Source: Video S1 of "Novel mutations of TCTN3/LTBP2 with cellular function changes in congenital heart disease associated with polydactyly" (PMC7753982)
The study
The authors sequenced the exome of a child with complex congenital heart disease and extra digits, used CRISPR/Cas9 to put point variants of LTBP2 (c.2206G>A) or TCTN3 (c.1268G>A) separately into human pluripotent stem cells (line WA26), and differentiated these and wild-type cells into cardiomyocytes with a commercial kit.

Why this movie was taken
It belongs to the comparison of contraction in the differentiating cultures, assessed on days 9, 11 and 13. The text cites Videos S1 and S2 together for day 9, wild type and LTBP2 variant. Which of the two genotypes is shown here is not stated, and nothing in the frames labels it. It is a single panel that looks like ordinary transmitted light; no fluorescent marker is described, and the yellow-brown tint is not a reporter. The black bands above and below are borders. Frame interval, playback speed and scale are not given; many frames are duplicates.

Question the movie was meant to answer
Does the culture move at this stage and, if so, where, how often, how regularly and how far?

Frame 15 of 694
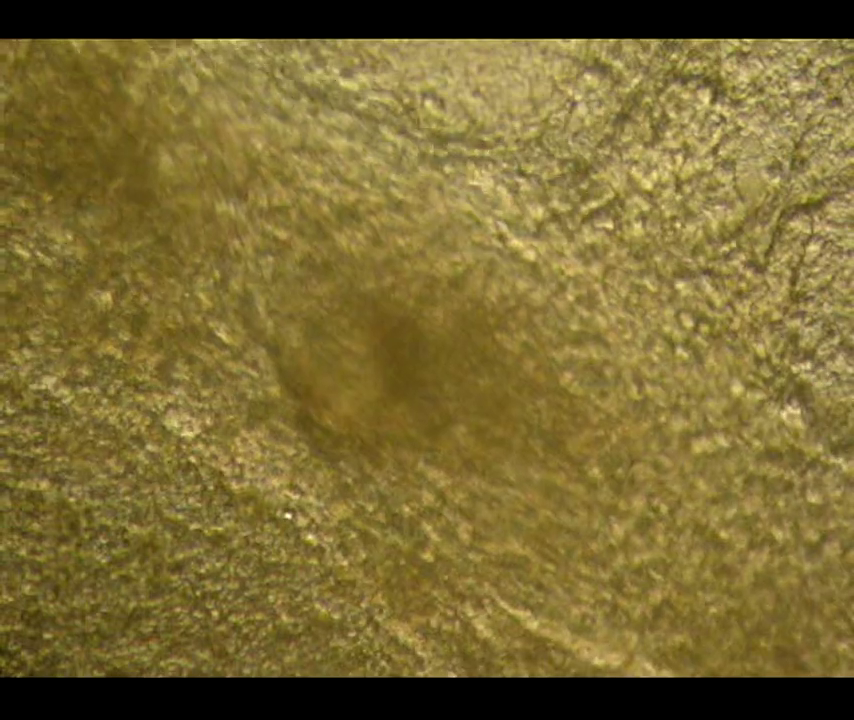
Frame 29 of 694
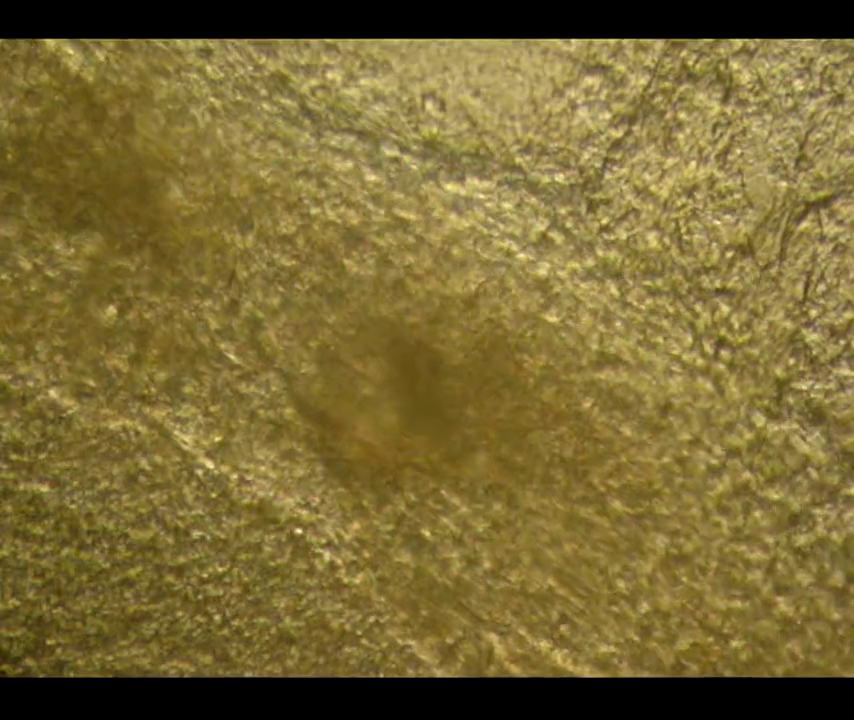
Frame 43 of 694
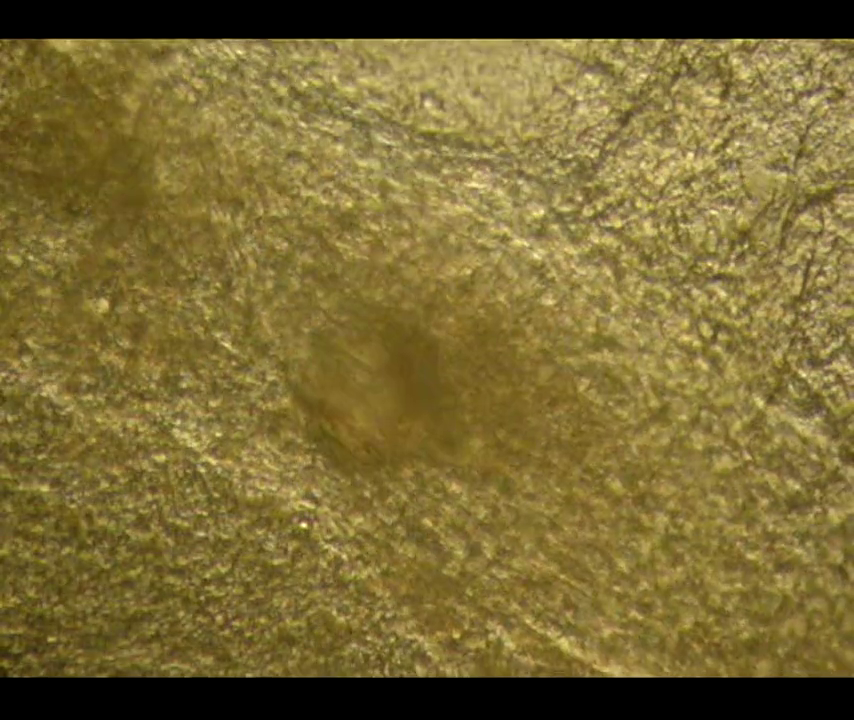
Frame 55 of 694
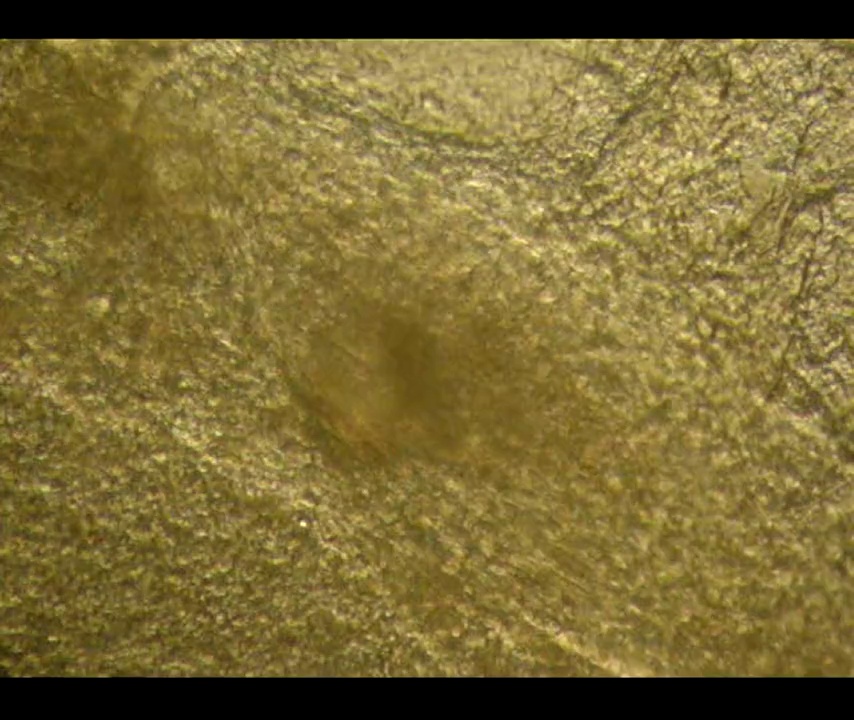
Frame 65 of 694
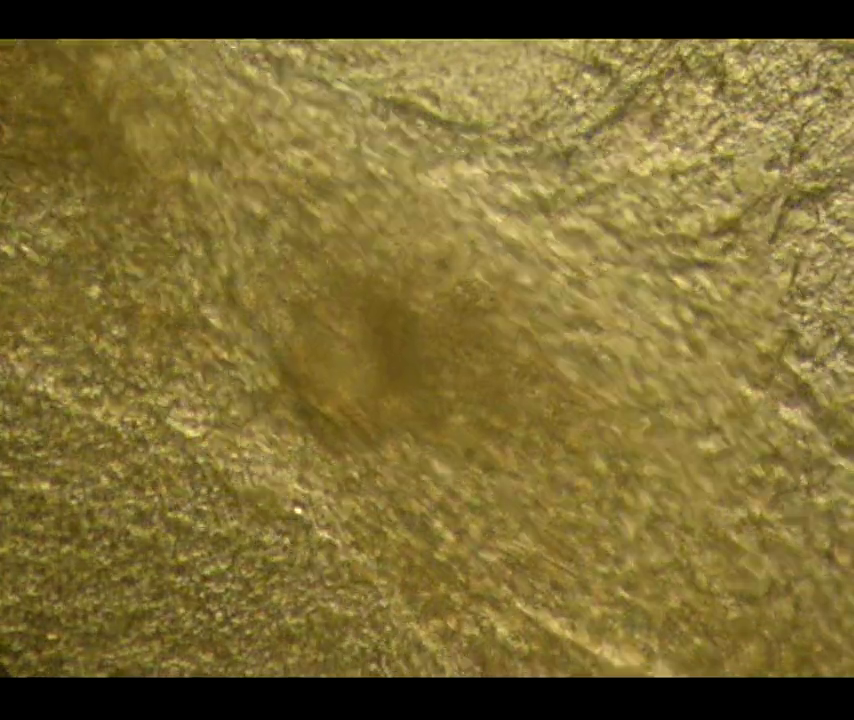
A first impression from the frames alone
Every pull is followed by a smooth overshoot past rest and a slow return, locked to the beat. Seen: the kymograph shows the same sharp pull, opposite-direction trough and slow glide to a flat rest in every complete cycle. Established: small tissue in fluid is normally overdamped, so recoil alone should not carry it past rest. Inference: a contraction passing along an anchored strip would pull toward the first-activated end and then toward the last-activated end, giving a biphasic displacement from one electrical beat. A second active group, or slow viscoelastic redistribution after uneven relaxation, could also produce it. A displacement-based beat detector could mistake the two excursions for two beats.

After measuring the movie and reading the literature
Each heartbeat pulls tissue both ways
On every fully tracked beat this sheet of stem-cell-derived heart tissue is first jerked toward one corner and then carried past its resting place the other way; it is still shortened as it passes through rest, so the second swing probably reflects uneven contraction and not a simple springy recoil, although the force itself was not measured.

What cannot be tested comes first: these files hold no calcium, voltage or force, and no passive release of arrested tissue, so the cause is inferred.

What is seen is firm. The tissue does not simply twitch and return. It is jerked toward the upper-left corner by about 35-45 px, crosses rest, travels about 15-30 px beyond and glides back to a flat rest. This happens in all 11 beats with a full tracking window, of 13 in the movie. In the averaged beat 58 of 62 moving patches overshoot by more than 5 px, but only 17 go back along nearly the same line; most travel round a loop. The lower-left flank scarcely moves and does not overshoot, which rules against stage shake.

Is tissue contracted or slack when it passes rest? Local area strain ignores bodily transport. In 11 of 11 beats all four moving regions are shortened as they cross rest, by about 3-7%. In the upper left, shortening is greatest when overshoot is greatest, again 11 of 11. One result cuts the other way: at their own overshoot peak the right and lower-right regions are slightly lengthened, by 1-2%, in 11 of 11 beats, and the centre is nearly relaxed. So the far tissue is being carried, by tissue elsewhere or by redistribution after uneven relaxation. Pure recoil is unlikely: the movement needs two spatial modes in every beat, and the late field is not the early one reversed.

I put active contraction with uneven timing at about 75%, uneven relaxation alone at 15%. The first reader's strip model is half right. Timing is uneven, but shortening inside the frame runs from right to upper left in 11 of 11 beats, opposite to a simple wave from the first-pulling corner. Part of both pulls seems to lie outside the frame. Electrical order cannot be read from this.

Of three other movies, S4 reverses clearly at 15 of 30 points, S2 only weakly, and S3 cannot be tested. Nothing here bears on genotype.

The source paper reports rates only, in the text read and in Figure 3E. The kind of event is known: PMC9299844 describes stable multi-peaked contraction on rigid dishes from mechanical tug-of-war. What is left is one signed, mapped example, and a caution: counting displacement peaks gives 25 for 13 beats, while difference from a rest frame gives 14.

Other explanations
(1) Viscoelastic redistribution after uneven relaxation as main cause: about 15%. For: E and SE are lengthened at peak overshoot (11 of 11). Against: rest is crossed while shortened (11 of 11 in 4 regions). Probably contributes late. (2) Pure elastic or inertial recoil: about 4%. Against: loops, two modes, shortened at crossing; small tissue in fluid is overdamped (established). Passive release untested. (3) A separately paced second group: about 4%; the fixed lag in 11 of 11 beats means it would have to be coupled. (4) Stage, focus or tracking artefact: about 2%; SW flank nearly still, synthetic warps recovered. Tilt out of plane could bias strain. Within the best explanation, propagated activation and near-simultaneous activation with regional differences in strength, duration or adhesion cannot be told apart here.

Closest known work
Nearest: PMC9299844 (opened, passages). Same: hiPSC-CM monolayers on rigid dishes show contraction traces with one, two or more peaks by region, constant from beat to beat, despite comparable voltage; its model has some cells shorten while neighbours stretch, then reverse. Differs: in the passages read, signed travel of a large tissue past rest is not shown. PMC7511828 (opened, passages): contraction from several sites, relaxation from the centre, passive stretch suggested; no overshoot in the passages. PMC6895104 (opened, passages): displacement, strain and propagation by image correlation; no overshoot. PMC5805275 (MUSCLEMOTION) and PMC12143780: abstracts only. Left as new: the signed excursion with its regional strain order in one culture, an instance and not a new kind.

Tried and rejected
Late field as scaled negative of early field: rejected, r -0.53 to -0.61 and two modes in 11 of 11 beats. NW-to-SE shortening wave in frame: not seen, order is the other way in 11 of 11. 'All tissue is contracted at peak overshoot': rejected, true in NW, weak in centre, false in E and SE. Early +2 to +4% stretch at t=2-4: not claimed, within tracking error (a +3% synthetic gave 0.4 to 5.4%). Double counting: |displacement| gives 25 peaks for 13 beats in NW, centre and SE, 13 in SW; frame-to-frame difference gives 37; difference from a rest frame gives 14, so that measure is nearly immune here. Genotype meaning: not testable, genotype unknown and one field each. Absolute rate: frame interval unknown.

